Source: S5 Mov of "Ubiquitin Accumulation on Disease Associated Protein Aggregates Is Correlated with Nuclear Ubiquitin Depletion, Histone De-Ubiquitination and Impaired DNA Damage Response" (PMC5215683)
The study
The authors express aggregation-prone proteins in cultured cells, mainly the human osteosarcoma line U2OS, and study ubiquitin and the response to DNA damage. Their main model is Htt-Q91: exon 1 of mutant huntingtin with 91 glutamines, a standard polyQ protein that can aggregate into inclusion bodies once its level is high enough.

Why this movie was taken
It follows up antibody staining of the DNA repair protein 53BP1 in fixed cells, using a tagged protein in living cells so that the observation does not depend on an antibody. Cells stably expressing 53BP1-GFP were transiently transfected with Htt-Q91-Cherry; the cell line is not stated for this movie (probably U2OS). No DNA-damaging drug is mentioned. Three stacked panels show the same field: top, 53BP1-GFP in grey; middle, Htt-Q91-Cherry in grey; bottom, merge with 53BP1-GFP green and Htt-Q91-Cherry red. The printed clock runs from 0 to 342 min over 115 frames, about 3 min apart. No scale bar is given.

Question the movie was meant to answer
How are 53BP1-GFP and Htt-Q91-Cherry each distributed in the cells over time, and does either distribution change?

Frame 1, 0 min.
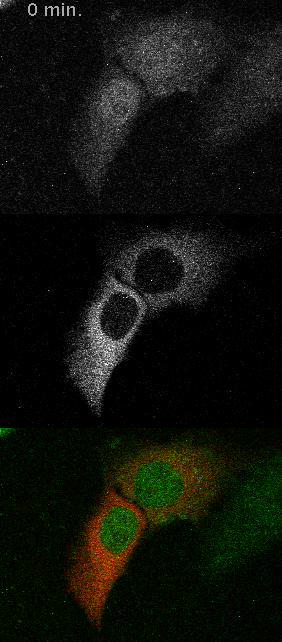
Two neighbouring cells are making soluble Htt-Q91 while also carrying 53BP1-GFP, so this is the starting state before any visible aggregation. Htt-Q91-Cherry fills their cytoplasm diffusely and is largely absent from the nuclei, with no inclusion body in view. The elongated lower cell holds more of it than its neighbour; from other work, a higher polyQ concentration makes nucleation of an inclusion more likely, so that cell is probably the better candidate. A third cell alongside has 53BP1-GFP but no detectable Htt-Q91, as expected from transient transfection.

53BP1 is normally a chromatin-associated repair protein that gathers at double-strand breaks, where it reads histone marks including ubiquitinated H2A, and forms nuclear foci. Here 53BP1-GFP is weak and present in both compartments, but it favours the nucleus, about 1.9-fold over the adjacent cytoplasm in the lower cell and 1.5-fold in the upper one. I see no clear repair foci, although the noise could hide small ones. The nuclei stand out in the merge both because of this excess and because Htt-Q91 is missing there.

The experiment asks whether 53BP1 stays dispersed or relocates, to nuclear foci or to an inclusion, if Htt-Q91 condenses. With no damaging drug mentioned, the main imposed stress is the polyQ protein itself.

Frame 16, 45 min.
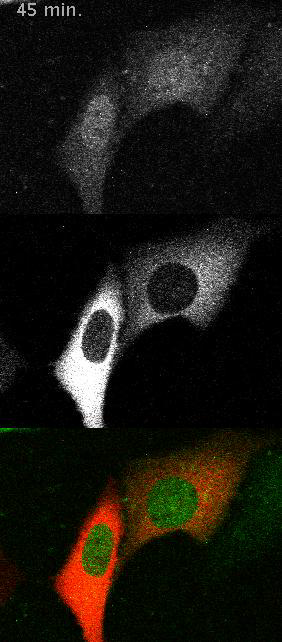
The lower cell is accumulating soluble Htt-Q91 faster than it clears it: Htt-Q91-Cherry nearly doubles in the cytoplasm around its nucleus through the 45 min and saturates the display in the thicker part of the cell, while the upper cell gains only modestly. Continued synthesis from the transfected plasmid, plus Cherry maturing on earlier-made protein, probably drives this. The cell briefly retracts its lower tip around 15-24 min, and thickening could add brightness then, but the signal keeps rising after it extends again.

Neither cell shows an inclusion. Htt-Q91 still fills the cytoplasm without the depletion expected if a growing inclusion were drawing in the soluble pool, although saturation could hide a small seed in the lower cell. The signal over its nucleus rises in step, staying near a quarter of the cytoplasmic level, so it may be limited entry or out-of-focus cytoplasmic light.

53BP1-GFP remains weak and dispersed, stronger in the nuclei, with no clear foci. Rising soluble Htt-Q91 has therefore not visibly relocated 53BP1 so far.

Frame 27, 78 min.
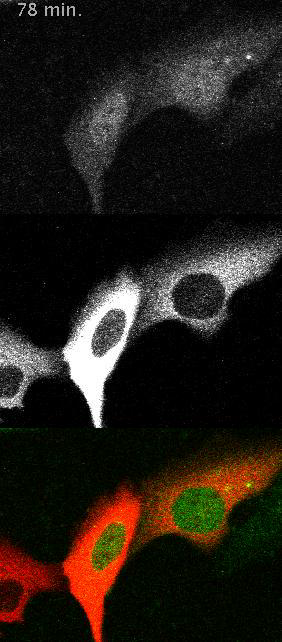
The cells are still loading soluble Htt-Q91 without condensing it. In the lower cell, Htt-Q91-Cherry now saturates nearly the whole cytoplasm, and the upper cell gains slowly, so synthesis still outpaces clearance. Neither soluble pool collapses, as it probably would if a growing inclusion were recruiting it, though saturation could still hide a seed in the lower cell.

A third Htt-Q91-expressing cell migrates in and extends a process to its neighbour by 78 min. It has almost no detectable 53BP1-GFP, even in its nucleus, so reporter expression varies within this supposedly stable line.

In the upper cell, a few compact GFP-channel puncta become obvious at 72-78 min. They lie in the cytoplasm, so they are not repair foci on chromatin, and they have no clear Htt-Q91 counterpart. They may be autofluorescent or GFP-containing vesicles, perhaps lysosomes, moving into focus; small 53BP1 clusters cannot be excluded. The rest of 53BP1-GFP stays diffuse and modestly nuclear.

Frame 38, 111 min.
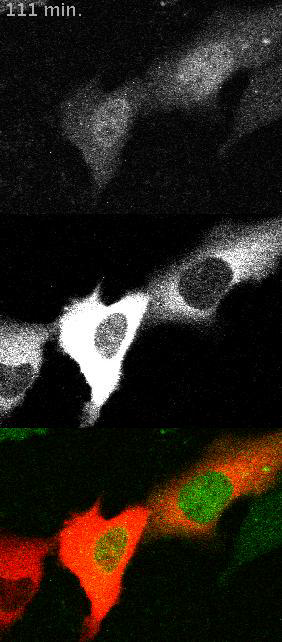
The lower cell remodels its shape while its Htt-Q91 stays soluble. It pulls in its long tail between 78 and 90 min, widens into a polygon, then puts out a thin, dim lamella at the same end from about 96 min. This looks like ordinary adhesion release and re-spreading, probably actomyosin-driven; nothing here ties it to polyQ toxicity.

Htt-Q91-Cherry still saturates that cytoplasm, and the signal over its nucleus keeps rising. Limited nuclear entry could explain this, as could blur from a thicker, brighter cytoplasm. No inclusion or loss of the soluble pool is visible in any cell, so even this high load has not visibly nucleated.

53BP1-GFP remains diffuse and modestly nuclear. Small dark gaps in the nuclei are probably nucleoli, and I see no convincing repair foci. The upper cell's brightest cytoplasmic punctum persists and travels with the cell, so it is a lasting structure, still plausibly a vesicle, rather than a passing focus effect.

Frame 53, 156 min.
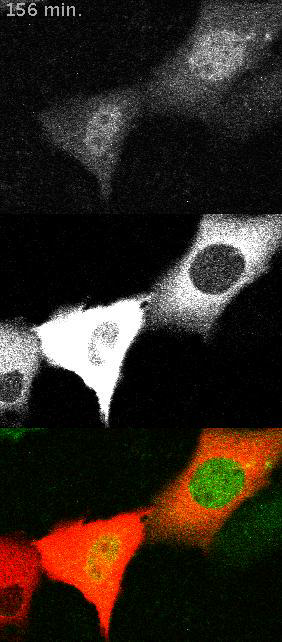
Htt-Q91 signal is spreading over part of the heavily loaded cell's nucleus, while its soluble load stays very high. A notch appears on one side of the nuclear void at about 132 min, stays shallow through 150 min, then deepens by 156 min into a saturated lobe that leaves the void C-shaped. The 53BP1-GFP outline, however, remains a full oval that runs across the notch, so the nucleus itself is not visibly dented or folded. Htt-Q91-rich cytoplasm lying over or under that part of the nucleus is the likelier explanation, with uneven entry also possible. In other work, juxtanuclear polyQ aggregates do indent the nuclear envelope [PMC2593798], but that is not what the nuclear marker shows here. Saturation could hide a compact core, and the surrounding Htt-Q91 has not been depleted, so I would not call aggregation yet.

The upper cell keeps slowly gaining Htt-Q91 and still excludes most of it from a smooth, round nucleus, so the notch is specific to the heavily loaded cell.

53BP1-GFP has grown brighter in both nuclei since the start, roughly doubling in the upper cell, which could be synthesis or a better-focused nucleus. It shows no accumulation at the notch and stays diffuse and nuclear-enriched, with probable nucleolar gaps and no clear foci. The upper cell's cytoplasmic puncta persist.

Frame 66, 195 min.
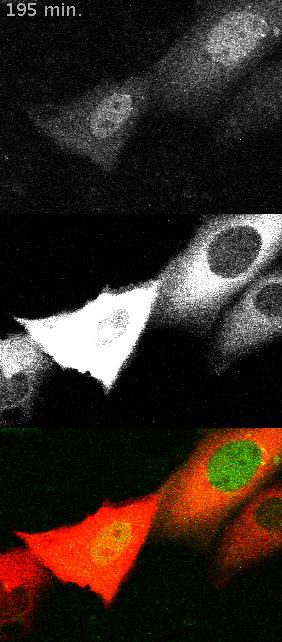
The neighbour that carried 53BP1-GFP without detectable Htt-Q91 has now begun to accumulate it. Htt-Q91-Cherry is barely above background at about 156-160 min, unmistakable by 168 min, and clearly fills its cytoplasm by 195 min, leaving the nucleus darker. This corrects my first reading of it as untransfected: it was probably a late expresser, perhaps because plasmid reached its nucleus later or Cherry was still maturing.

In the heavily loaded lower cell the sharp notch in the nuclear void softens after 165 min, but the void does not recover. It covers about two thirds to three quarters of the 53BP1-GFP nucleus until about 177 min and shrinks to a patchy two fifths by 195 min, while the 53BP1-GFP outline stays a smooth oval. Htt-Q91 is thus spreading across the whole nuclear region rather than growing from one spot, which weakens the nascent-inclusion idea. The cytoplasm remains saturated. The cell's trailing process forks, then retracts by about 189 min as the opposite corner extends, which looks like ordinary motility.

Htt-Q91 shows no visible condensation or depletion in any cell. 53BP1-GFP stays diffuse and nuclear-enriched, without clear foci, and the upper cell's cytoplasmic puncta persist.

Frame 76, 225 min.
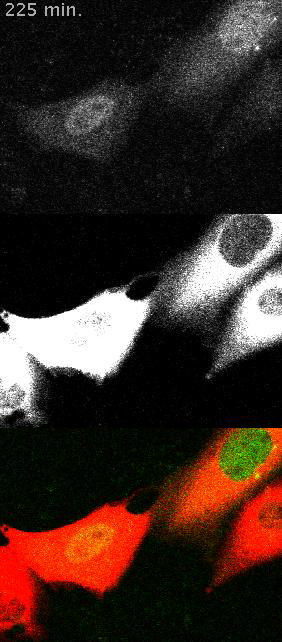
The two newer expressers are now loading soluble Htt-Q91 quickly. The late expresser beside the upper cell and the cell that migrated in both go from patchy signal to near saturation by 225 min, while their nuclei remain darker. Synthesis and Cherry maturation probably still outpace clearance, and no cell shows an inclusion or a depleted soluble pool.

In the heavily loaded cell, Htt-Q91 signal over the nucleus climbs until only two faint patches of the void remain. They lie at or close to the two nucleolar gaps in 53BP1-GFP, whose oval outline shows an intact nucleus. Htt-Q91 is therefore probably entering the nucleoplasm while nucleoli exclude it; blur from saturated cytoplasm adds to the signal, and nothing here is compact enough to call an aggregate.

That cell also partly pulls away from the upper cell: a slit at about 210 min becomes an oval gap by 216 min, bridged by a thin strand, probably a retraction fibre.

53BP1-GFP dims slightly, perhaps through bleaching or focus, but stays diffuse and nuclear-enriched without clear foci.

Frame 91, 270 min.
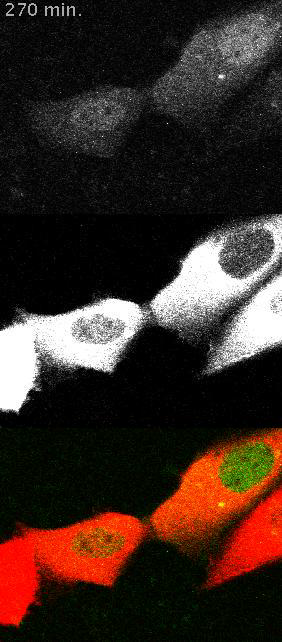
The heavily loaded cell abruptly loses much of its soluble Htt-Q91, the first such drop in the movie. Its cytoplasm and nuclear region are still saturated at 267 min, but by 270 min the nucleus is again a clear oval void and the cytoplasm falls below saturation at its edges. Its neighbours stay bright or brighten, so dimmer illumination is unlikely. In other work, a nucleating inclusion drains the diffuse pool within minutes, so recruitment is now the leading guess. A solid, still-saturated patch beside the nucleus is a candidate inclusion, but saturation hides its edges. Leakage or a change in cell thickness or focus remains possible.

The unsaturated nucleus now shows where the nuclear signal sits: Htt-Q91 is about a fifth weaker in the nucleolar gaps than in the surrounding nucleoplasm, matching 53BP1-GFP. So some soluble Htt-Q91 had entered the nucleoplasm, rather than merely lying over it.

53BP1-GFP forms no focus or inclusion-like cluster. Its nuclear excess dips slightly, but the nucleus remains close to twice the cytoplasm, with a clear outline and nucleolar gaps.

The upper cell closes the gap with this neighbour by 234 min, then draws in and thickens, leaving a narrow contact. Its Htt-Q91 stays soluble and mostly excluded from the nucleus, while its GFP-channel punctum persists in the cytoplasm.

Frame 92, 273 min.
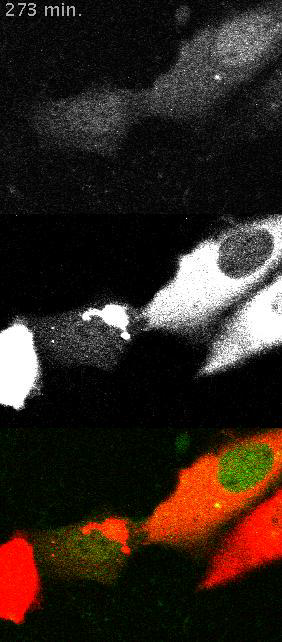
The heavily loaded cell has condensed its Htt-Q91 into an inclusion beside the nucleus, draining most of the soluble pool within about 3 min. Htt-Q91-Cherry now forms an irregular, saturated mass with an arm curving along the nuclear edge and a small lobe at its other end, while the surrounding cytoplasm becomes faint. Its equally bright neighbours barely change, so recruitment, rather than leakage or focus, now best explains the drop at 270 min; the solid patch beside the nucleus then was probably this inclusion already growing.

The nuclear void disappears because the cytoplasm falls to or below the nuclear level. The signal over the nucleus also falls, to roughly a third of its 270 min value, so beyond any blur the nucleoplasmic Htt-Q91 was probably mobile and left for the cytoplasmic inclusion. Two tiny Htt-Q91 puncta far from the mass may be separate small aggregates.

53BP1-GFP does not visibly gather at the inclusion or in foci, although the inclusion already saturates the Cherry channel; bleed-through is therefore weak at this stage. The 53BP1-GFP nuclear outline and nucleolar gaps become less crisp, yet the nuclear region is still clearly brighter than the cell's rim. The neighbours still hold soluble Htt-Q91, consistent with chance nucleation.

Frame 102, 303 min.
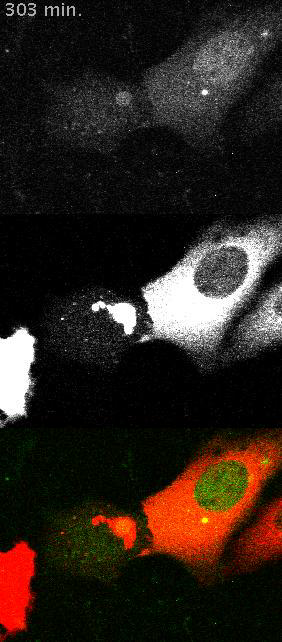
The inclusion is now collecting GFP-channel signal, so 53BP1-GFP is probably being drawn into it after Htt-Q91 condensed. A round patch is faintly detectable at 279-282 min, clear by 288 min, and reaches about 3.5 times the local cytoplasm by 303 min over the inclusion's main lobe, while the beaded arm stays largely unlabelled. It lies beside the nucleus, so it is not a repair focus. Over the same minutes the cell's nuclear 53BP1-GFP excess drains gradually, falling by roughly a third between 279 and 300 min while the surrounding signal barely changes and the upper cell's nucleus holds steady. That pattern fits redistribution better than bleaching, although focus may contribute. Cherry bleed-through is an unlikely main cause: the patch appeared several minutes after the inclusion saturated, the equally saturated arm lacks it, and the saturated neighbour shows only a trace of GFP signal. From about 294-297 min a few faint GFP-channel puncta also appear in this cell's cytoplasm without Htt-Q91 counterparts; their nature is unclear.

Htt-Q91 recruitment continues more slowly: the remaining haze fades and the small lobe joins the main mass by 279 min.

The late expresser abruptly loses much of its soluble Htt-Q91 between 300 and 303 min, while the upper cell stays bright. A second nucleation is plausible, but no inclusion is visible in the part within view. The upper cell keeps Htt-Q91 soluble and 53BP1-GFP nuclear-enriched; its cytoplasmic punctum persists.

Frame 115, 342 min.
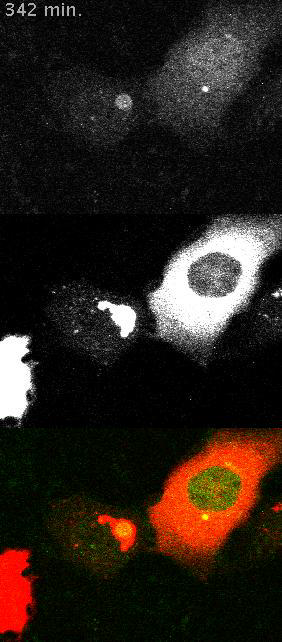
The late expresser has now almost certainly condensed its Htt-Q91 too: its soluble pool collapses to a faint haze, mostly by 306 min and fully by 309 min, while the upper cell stays saturated. Small bright Htt-Q91 puncta then remain, and larger compact spots sit at the edge of view by 342 min. Its main inclusion probably lies outside the field, so whether 53BP1 joins it cannot be judged.

In the first cell, the inclusion has matured rather than grown much. Its beaded arm consolidates into a continuous strand by about 312 min, and a few small puncta persist in the cytoplasm. The round 53BP1-GFP patch on the main lobe keeps brightening, by about 40% since 303 min, and ends more than four times brighter than the local cytoplasm. The cell's diffuse signal fades only until about 312-318 min and then levels off, while the patch goes on rising and the arm does not. That favours continued recruitment over bleaching or bleed-through, though neither is formally excluded.

The upper cell draws in its margins but keeps Htt-Q91 soluble in its cytoplasm. Htt-Q91 signal over the centre of its nucleus roughly doubles, which may be nuclear entry or cytoplasm lying over it as the cell contracts. Its 53BP1-GFP stays dispersed with a nuclear excess that is weaker than earlier, so visible relocation accompanies condensation, not high soluble Htt-Q91 alone.

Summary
Transfected cells make Htt-Q91 faster than they clear it, so a soluble cytoplasmic pool builds up until an inclusion nucleates and drains it. At 0 min two cells hold diffuse Htt-Q91-Cherry, largely excluded from their nuclei, and 53BP1-GFP is diffuse and 1.5- to 2-fold nuclear. The lower cell's Htt-Q91 approaches display saturation by 45-78 min and stays soluble for about three hours while the cell moves and re-spreads. A notch in its nuclear void at 132-165 min is not an indentation, since the 53BP1-GFP outline stays oval; some Htt-Q91 later enters the nucleoplasm. The soluble pool drops between 267 and 270 min, and by 273 min Htt-Q91 forms an irregular inclusion beside the nucleus. GFP-channel signal then gathers on the inclusion's main lobe, faintly at 279-282 min and clearly from 288 min, as the nuclear excess drains. A late expresser, detectable from about 156-160 min, loses its soluble pool at 300-309 min, leaving puncta and compact spots at the edge of view. The upper cell keeps Htt-Q91 soluble throughout.

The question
Both distributions change, and the movie answers partly. Htt-Q91-Cherry goes from diffuse cytoplasm to a juxtanuclear inclusion, clearly shown at 267-273 min. 53BP1-GFP starts dispersed and nuclear-enriched, without clear repair foci. Its nuclear excess weakens gradually from about 270 min, and GFP joins the inclusion from 279 min, reaching more than four times the local cytoplasm by 342 min. The upper cell, with abundant soluble Htt-Q91, keeps 53BP1-GFP dispersed, so relocation accompanies condensation. Bleed-through is an unlikely main cause: the saturated inclusion had no GFP patch at 273-276 min, and its arm never gains a comparable one. Bleaching fits poorly, because the neighbour's nucleus held steady during the main loss. Focus is not excluded, only one inclusion can be followed in both channels, and without a GFP-only control, specific recruitment of 53BP1 is unproven. Effects on DNA repair are not tested.

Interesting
1. The GFP signal marks the inclusion's round lobe but hardly its arm (288-342 min). The lobe may be a structurally distinct, more receptive core, or simply thicker. Proteins with long disordered regions are preferentially recruited to polyQ aggregates [PMC4552826], which could apply to 53BP1. Moderately sure of the pattern, unsure of the cause. Test with unsaturated z-stacks, a GFP-only control, Cherry-only cells and FRAP of each region.

2. The nuclear 53BP1-GFP excess drains over roughly 30 min from about 270 min, overlapping the growth of the patch. Simple redistribution to the inclusion, weaker chromatin retention after ubiquitin loss, or a leaky nuclear envelope could each explain it. In the companion YFP-ubiquitin movie, ubiquitin reaches the aggregate only after about an hour and nuclear ubiquitin falls slowly, so ubiquitin depletion looks too slow for the onset here. A companion NLS-YFP movie is reported to show envelope rupture, yet elsewhere cytosolic polyQ aggregates only slightly raised rupture rates [PMC11329780]. Low confidence in the mechanism. Test by imaging tagged ubiquitin and an NLS reporter alongside 53BP1, with bleaching controls.

3. Nucleation does not follow expression time or brightness simply: the late expresser collapses about 145 min after detection, the upper cell, expressing from the start, never does, and the migrating cell stays saturated to the end. In yeast, inclusions need a threshold concentration, but not every cell above it forms one [PMC8368079]. Chance, local concentration or chaperone capacity could explain this. Moderately sure, though saturation hides true levels. Test with calibrated Htt-Q91 imaging in many cells and altered Hsp70/DNAJB levels.

